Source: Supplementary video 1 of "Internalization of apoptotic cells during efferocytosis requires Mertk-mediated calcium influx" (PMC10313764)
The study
The authors use mouse macrophages to ask what intracellular calcium does during efferocytosis, the engulfment of apoptotic cells. As stand-ins for apoptotic cells they use PS beads: polystyrene beads 6-8 µm across, coated with phosphatidylserine.

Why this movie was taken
To follow intracellular calcium in living mouse bone marrow-derived macrophages given PS beads. Cells were loaded for 30 min with Fluo-4, a calcium indicator that is brighter when calcium is higher, without (left column, Ctrl) or with (right column, BAPTA-AM) 5 µM BAPTA-AM, an intracellular calcium chelator. Top row: Fluo-4 alone, on a colour scale from black (low) through red to yellow (high). Bottom row: Fluo-4 in red over the DIC image, which also shows the beads. Confocal time-lapse; beads are added after 1 min. Images were taken every second for 10 min; the file has 360 frames and no printed clock, so the real time per movie frame is unsure. Scale bar 10 µm.

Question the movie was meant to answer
How does the Fluo-4 signal behave over time, before and after beads are added, in each of the two conditions?

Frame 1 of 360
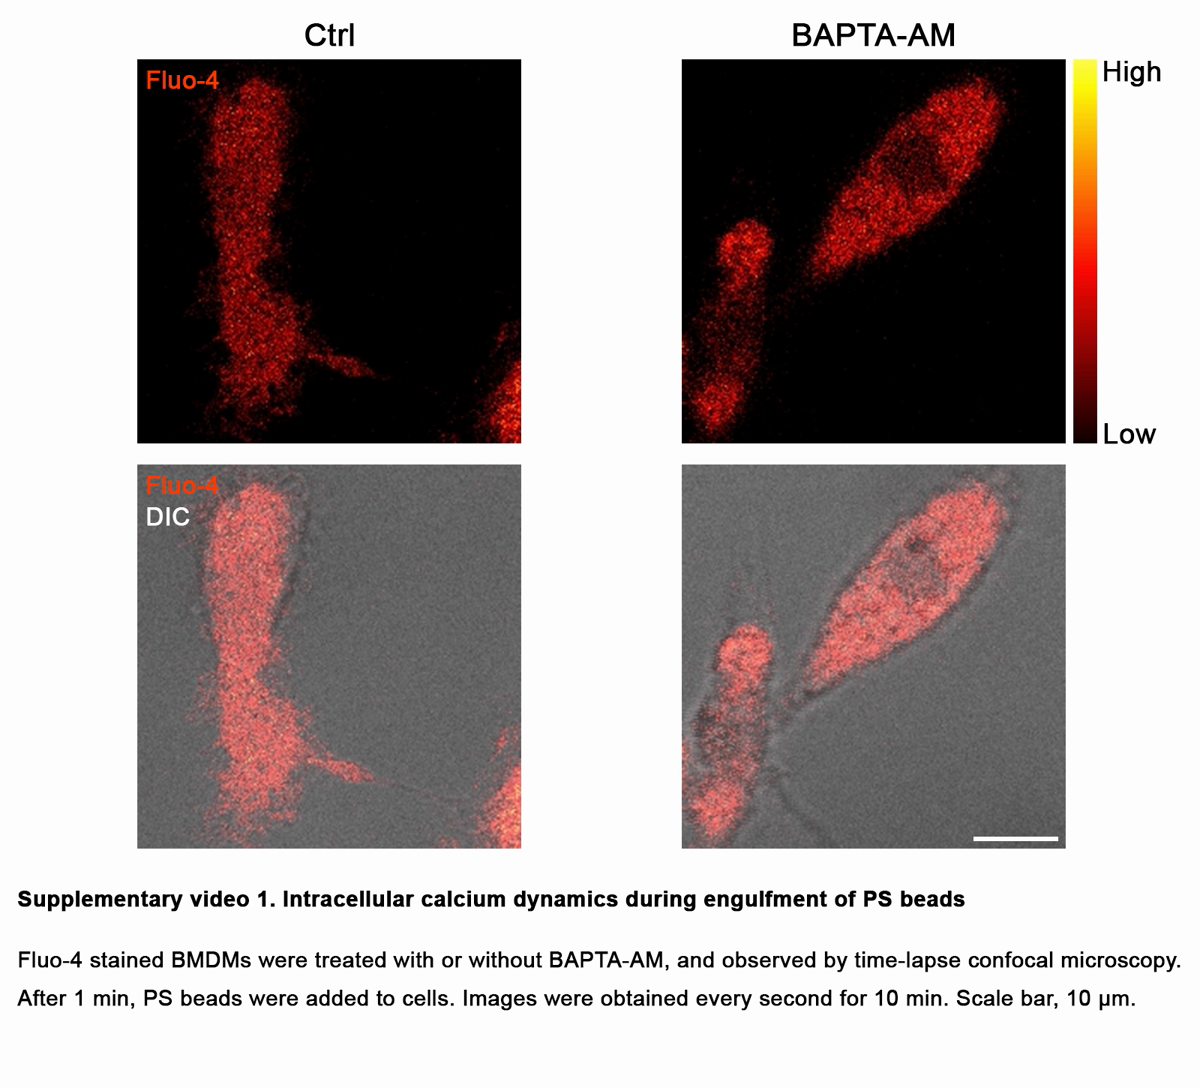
These bone marrow-derived macrophages are at rest, with no beads yet in view. Macrophages normally keep free calcium near 100 nM by pumping it out of the cell and into the ER, which leaves steep gradients across both membranes. In other work, phosphatidylserine on apoptotic cells, sensed in part through Mertk, activates PLCγ1 and IP3 receptors, releases ER calcium and opens Orai1-STIM1 store-operated entry [PMC8534458]. The PS beads present that "eat-me" lipid without the rest of a dying cell, so the experiment asks whether this cue raises calcium and whether BAPTA, trapped in the cytosol after esterases cleave its AM groups, blunts the rise.

In the control, Fluo-4 is dim and fairly even through an elongated cell with frayed, probably ruffling edges and one thin process; a neighbour cut off by the field edge is brighter. The BAPTA-loaded cells start somewhat brighter than the main control cell. That does not show higher calcium, because Fluo-4 intensity also depends on dye loading, focus and cell thickness, so each cell's change from its own baseline matters most. The dim oval in the larger BAPTA cell is probably its nucleus.

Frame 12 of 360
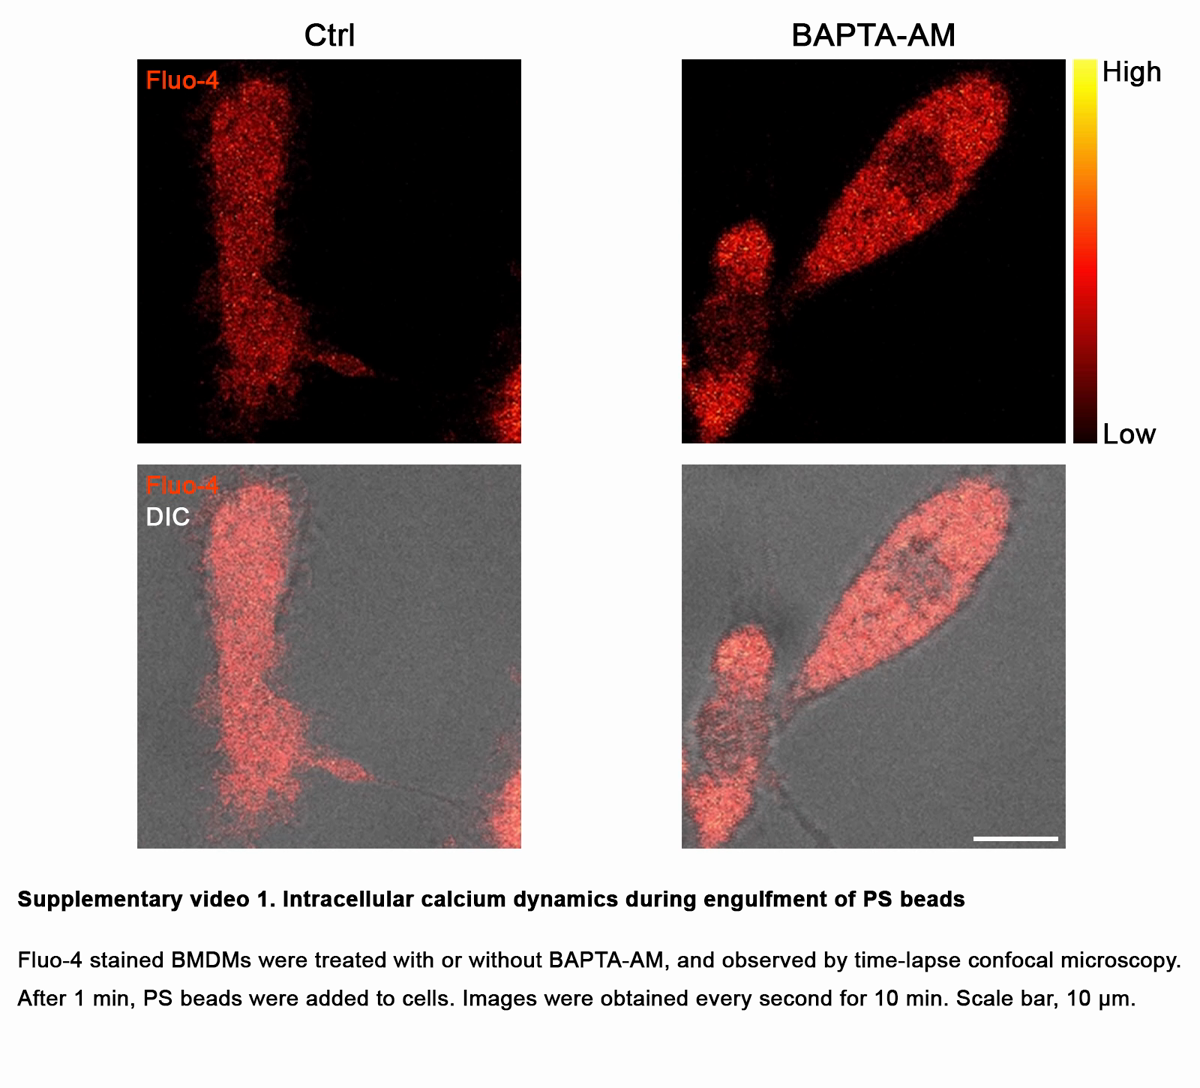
The macrophages in both conditions are still at rest: no cell produces a spike or a travelling wave. The control cell's Fluo-4 signal stays low and even, creeping up by no more than about a tenth, as expected when pumps and leak are in balance.

Both BAPTA-loaded cells also brighten, the larger by about a tenth and the smaller more, chiefly at its far end. I would not read this as calcium release, because their outlines extend and the larger cell's margin sharpens at the same time, which points to the confocal plane settling deeper into the cells. BAPTA also buffers calcium changes rather than necessarily setting a lower resting level. This drift means the first seconds are a poor baseline, and a real response will have to outpace it. The smaller cell's dim middle is probably its nucleus.

Blurred shadows drift through the medium beside the BAPTA-loaded cells, out of focus. They could be suspended beads or other floating material, but no sharp bead touches a macrophage, so there is no visible contact through which phosphatidylserine receptors could be engaged.

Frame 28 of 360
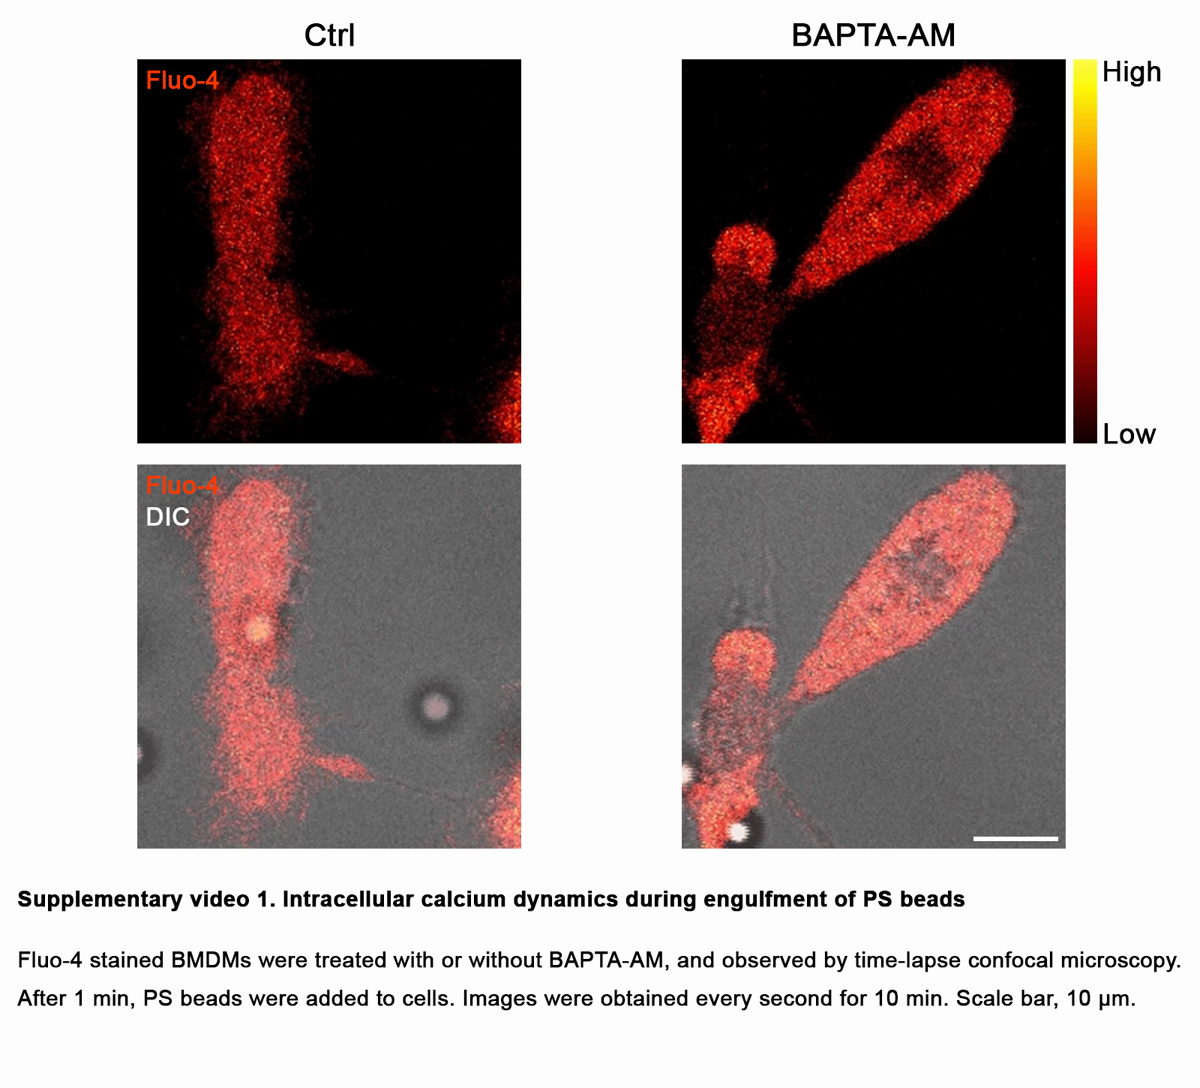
The macrophages are now meeting their targets, but neither condition has answered with a distinct calcium rise. In the control, a bead settles over the narrow middle of the main cell and sharpens as it sinks. Fluo-4 creeps up by roughly a fifth along the cell, but the BAPTA-loaded cells drift up by about a tenth to a fifth as their margins continue to sharpen, and the control's creep begins before its bead appears. Focus can therefore account for most of it. In the BAPTA-loaded field, a bead comes down over the smaller cell and shifts toward its far end, and a second lies at that cell's outer side; the larger cell has none.

These beads are probably still settling or only loosely held: the first one's drift suggests weak adhesion, and no membrane cup is visible around any of them. Overlap from above does not prove contact, so phosphatidylserine receptors may not yet be engaged, or too few may be clustered to trigger release. The lack of a distinct response therefore says nothing yet about BAPTA.

The blurred shadows noted earlier were most likely these beads sinking.

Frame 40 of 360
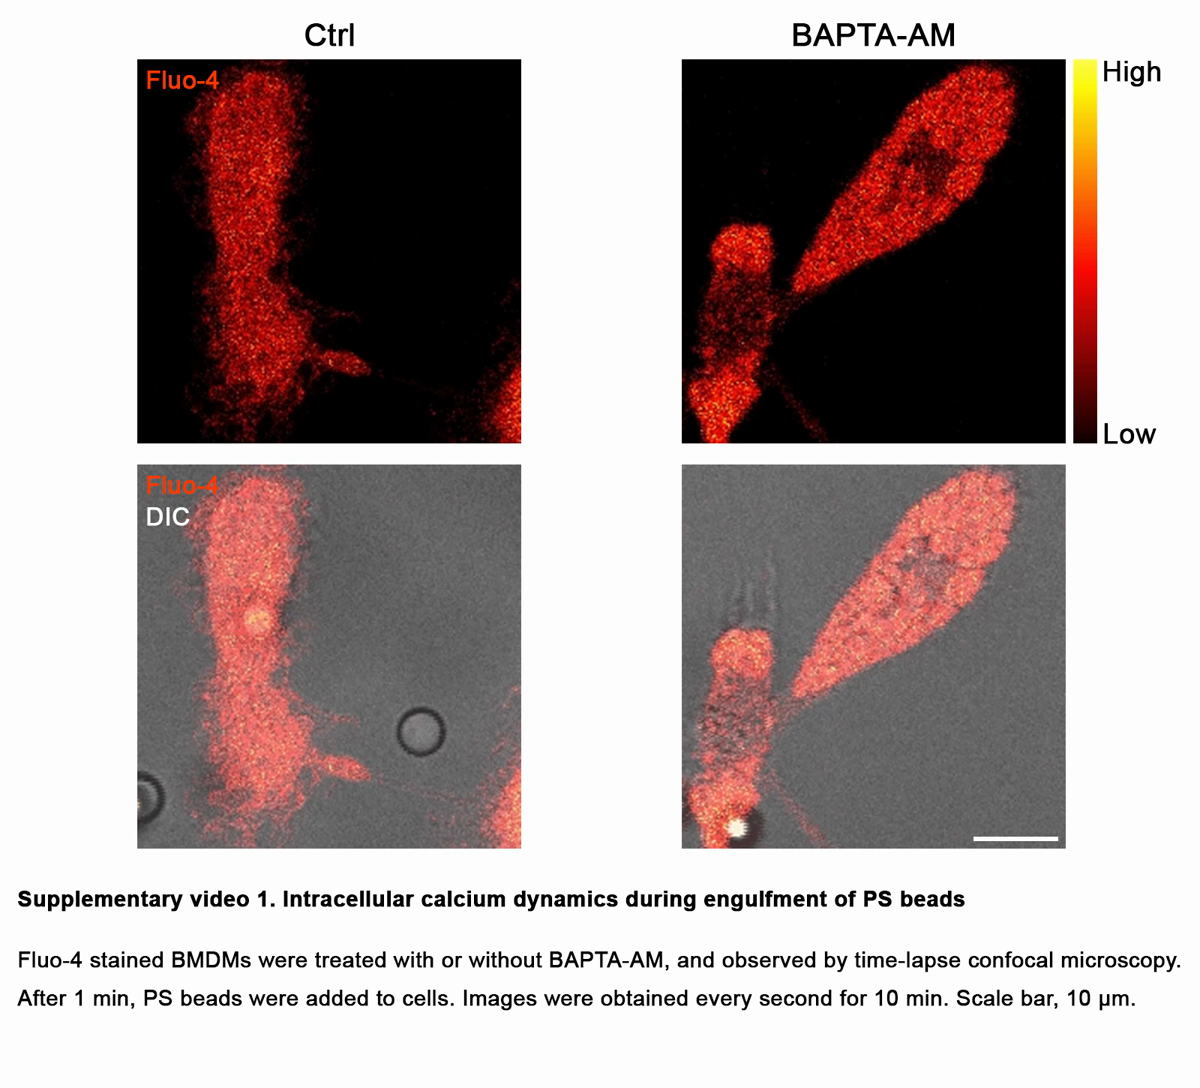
The control macrophage now probably carries a bead on its upper surface, and its calcium is probably starting to rise. Fluo-4 climbs by about a fifth along the cell and by about a quarter near the bead, roughly two to three times the drift in the BAPTA-loaded cells over the same interval. There is no spike, wave or hotspot confined to the bead, so the signal would be spreading quickly or arising through much of the cytoplasm at once. The bead stays over the cell's narrow middle, while a free bead beside the cell sinks until its rim is sharp, probably near the coverslip. Being stopped at a higher level fits support by the cell, and the rise follows the bead's arrival by a few tens of seconds at most, as receptor signalling would predict. Coincidence with the drift is not excluded.

Fine extensions become visible at the control cell's side, short of the free bead; they could be new protrusions or existing ones becoming brighter.

The BAPTA-loaded cells drift up slightly. One bead remains over the smaller cell's end, while the one at its outer side is no longer in view, so that contact was not firm. The larger cell's outline grows more lobed, probably from edge remodelling.

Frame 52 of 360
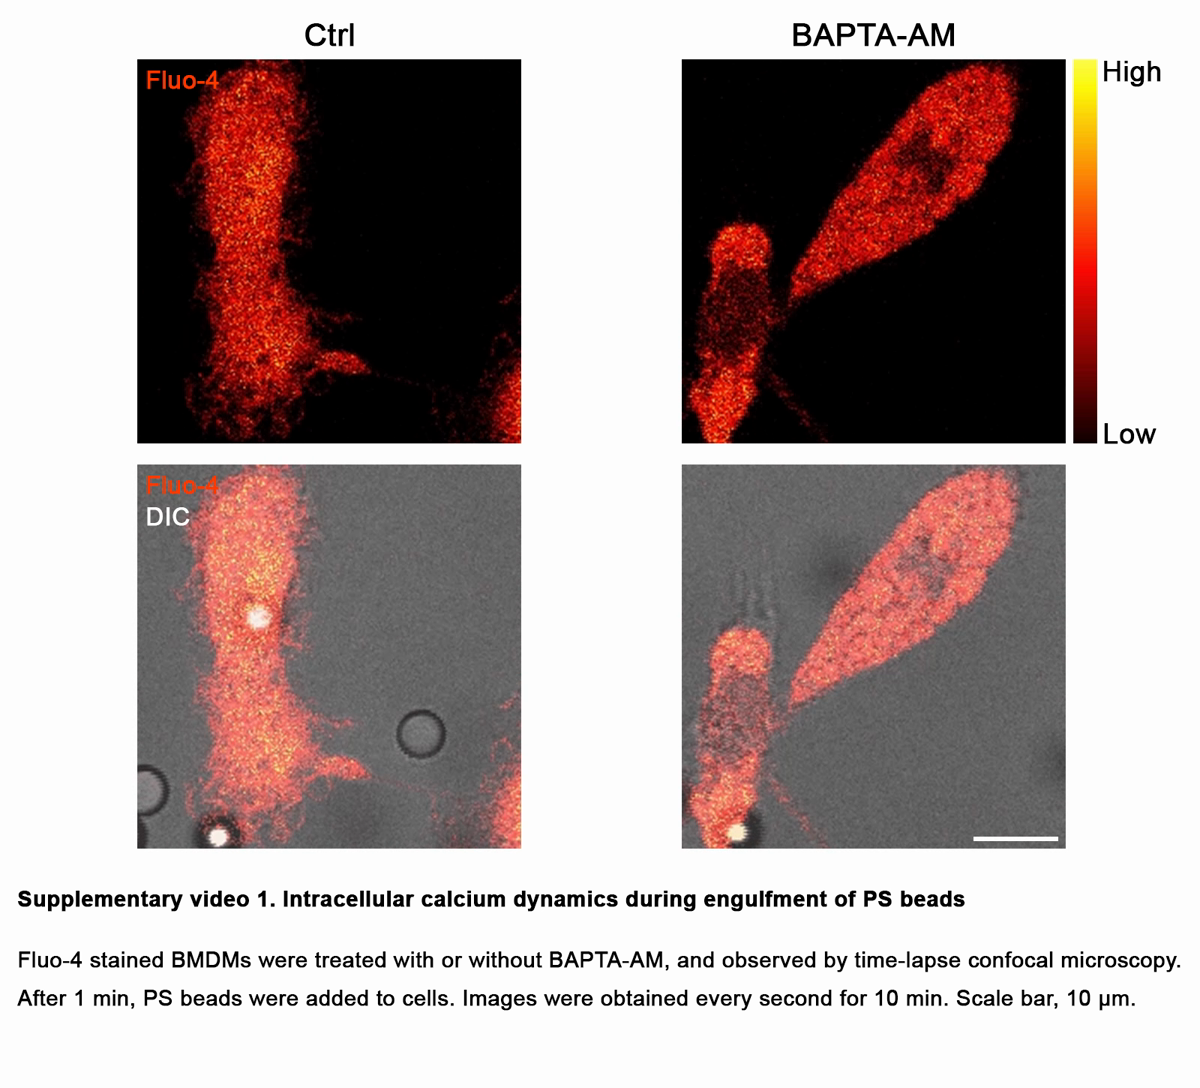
The control macrophage is now in the steep part of a whole-cell calcium rise. Fluo-4 climbs by nearly a third across the cell body within this interval, reaching roughly twice its starting level, and the broad end, the waist and the frayed end all climb together. No front travels from the bead and no hotspot is confined to it, although the gain is largest in the body close to the bead. A signal that spreads through the cytosol, such as IP3-driven ER release followed by store-operated entry, would fit, but Fluo-4 cannot identify the source.

Focus is an unlikely cause, because the bead settled beside the cell keeps the same rim. The cut-off neighbour brightens only briefly, by less than a fifth, and is already falling while the main cell keeps rising, so this is not a lasting field-wide change. A second bead settles at the main cell's frayed end after the brightening has begun, so it did not start it. The first bead is the better candidate trigger, though no engulfing cup is visible.

The BAPTA-loaded cells do not change in this interval, even with a bead still over the smaller one. This fits calcium buffering, but firm bead contact there remains unproven.

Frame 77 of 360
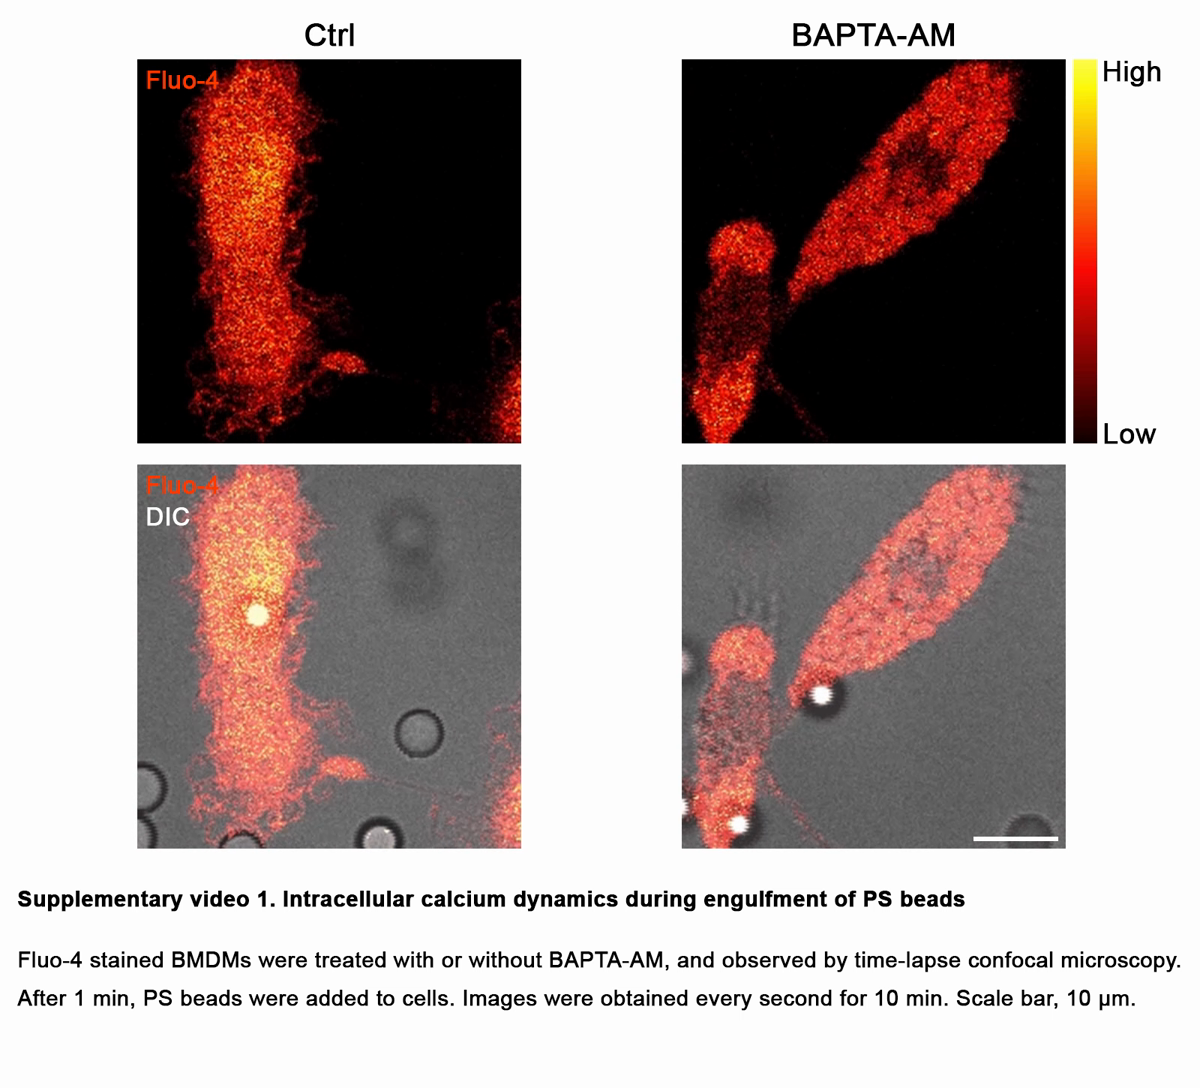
The control macrophage's calcium climbs steeply for the first part of the interval, then holds as a plateau. Fluo-4 rises through the broad end, body, waist and frayed end together, levelling off within about 10-15 s at roughly two to three times the starting level. It is highest in the body just beyond the bead, while the half nearer the frayed end slips back slightly from its own peak. A plateau lasting this long suggests continuing release or entry rather than a single brief puff. The near-simultaneous rise argues for a cell-wide signal; the bead-side maximum could reflect a local trigger or a thicker, ER-rich region. Curled, ring-like ruffles show clearly along the frayed margin.

The first bead hardly moves and stays above the settled beads, so it is probably held on the cell, but no cup proves uptake. The bead at the frayed end rolls off the margin and sinks, but it stops against the cell's edge instead of drifting away.

A bead arrives over the larger BAPTA-loaded cell's narrow tip and shifts to its edge, while the smaller cell keeps its bead. Neither cell's Fluo-4 rises. The persistent bead makes lack of contact a weaker explanation and favours buffering, though receptor engagement remains unproven. The larger cell's margin becomes more uneven, probably by remodelling.

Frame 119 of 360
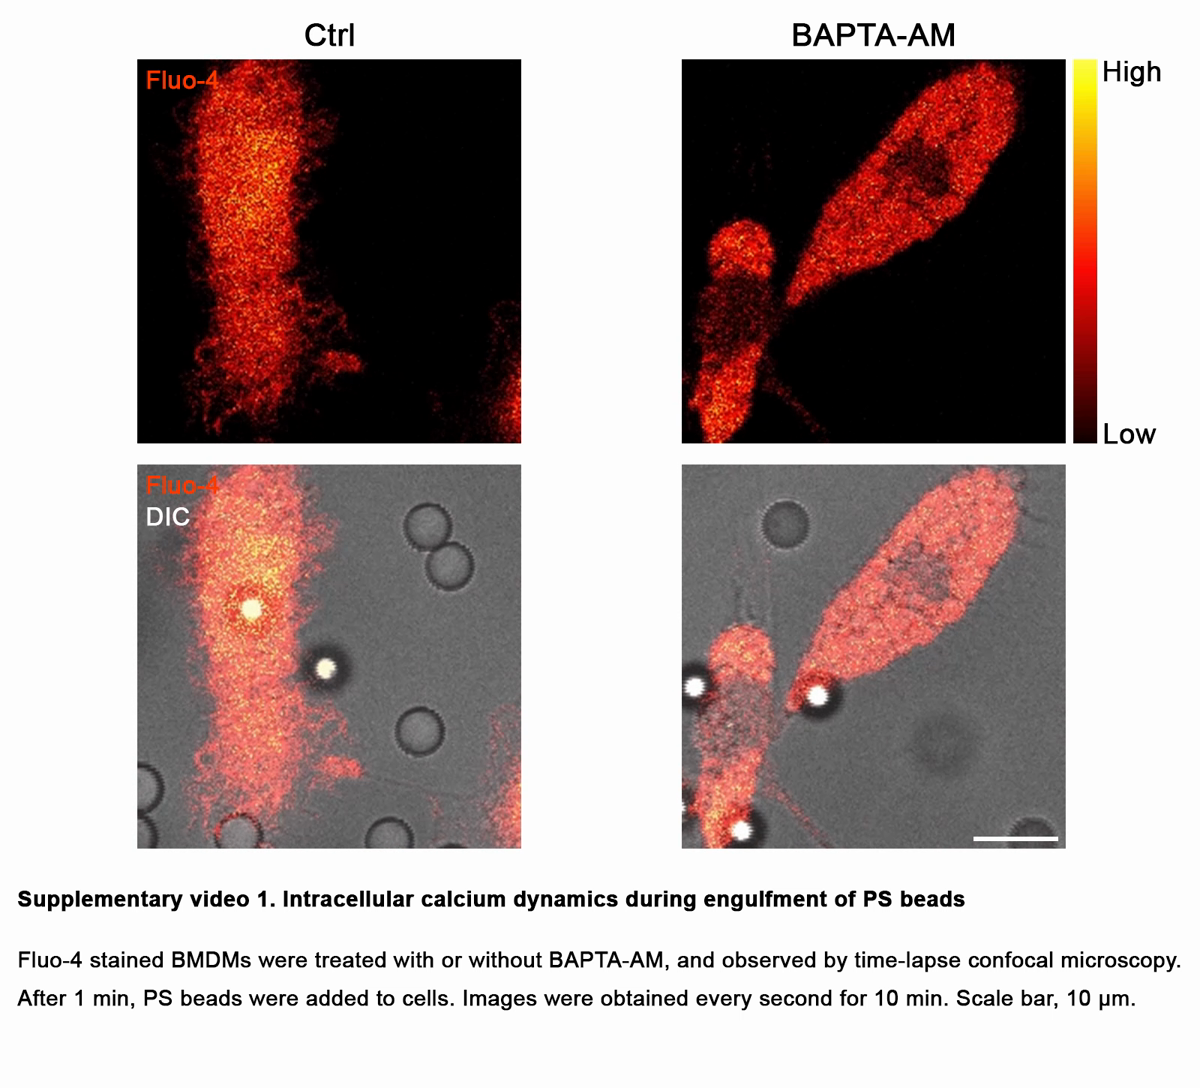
The control macrophage passes its calcium peak and begins to draw a bead into its frayed end. Fluo-4 peaks early in the interval, at a little over twice the starting level averaged over the body and about three times near the first bead, then declines everywhere, faster toward the frayed end. Calcium removal by SERCA and plasma-membrane pumps is probably starting to outpace release or entry; the BAPTA-loaded cells' steady signal argues against general bleaching. No wave or second spike appears.

The bead that had settled against the frayed margin moves about 2 µm inward, and a dark notch edged by Fluo-4-filled cytoplasm forms where it presses in. This is the first sign of a phagocytic cup, and it takes shape as calcium comes off its peak. The pull probably comes from actin-based extensions holding the bead, although the cell advancing over it would look similar.

The bead over the cell's middle gains a clearer dark rim but leaves no Fluo-4-free hole, so it is not visibly internalised. Another bead drops beside the cell only at the end.

The BAPTA-loaded cells stay flat even though beads persist at the smaller cell's far end and the larger cell's tip, and another rests beside the smaller cell. These lasting associations strengthen the case for buffering.

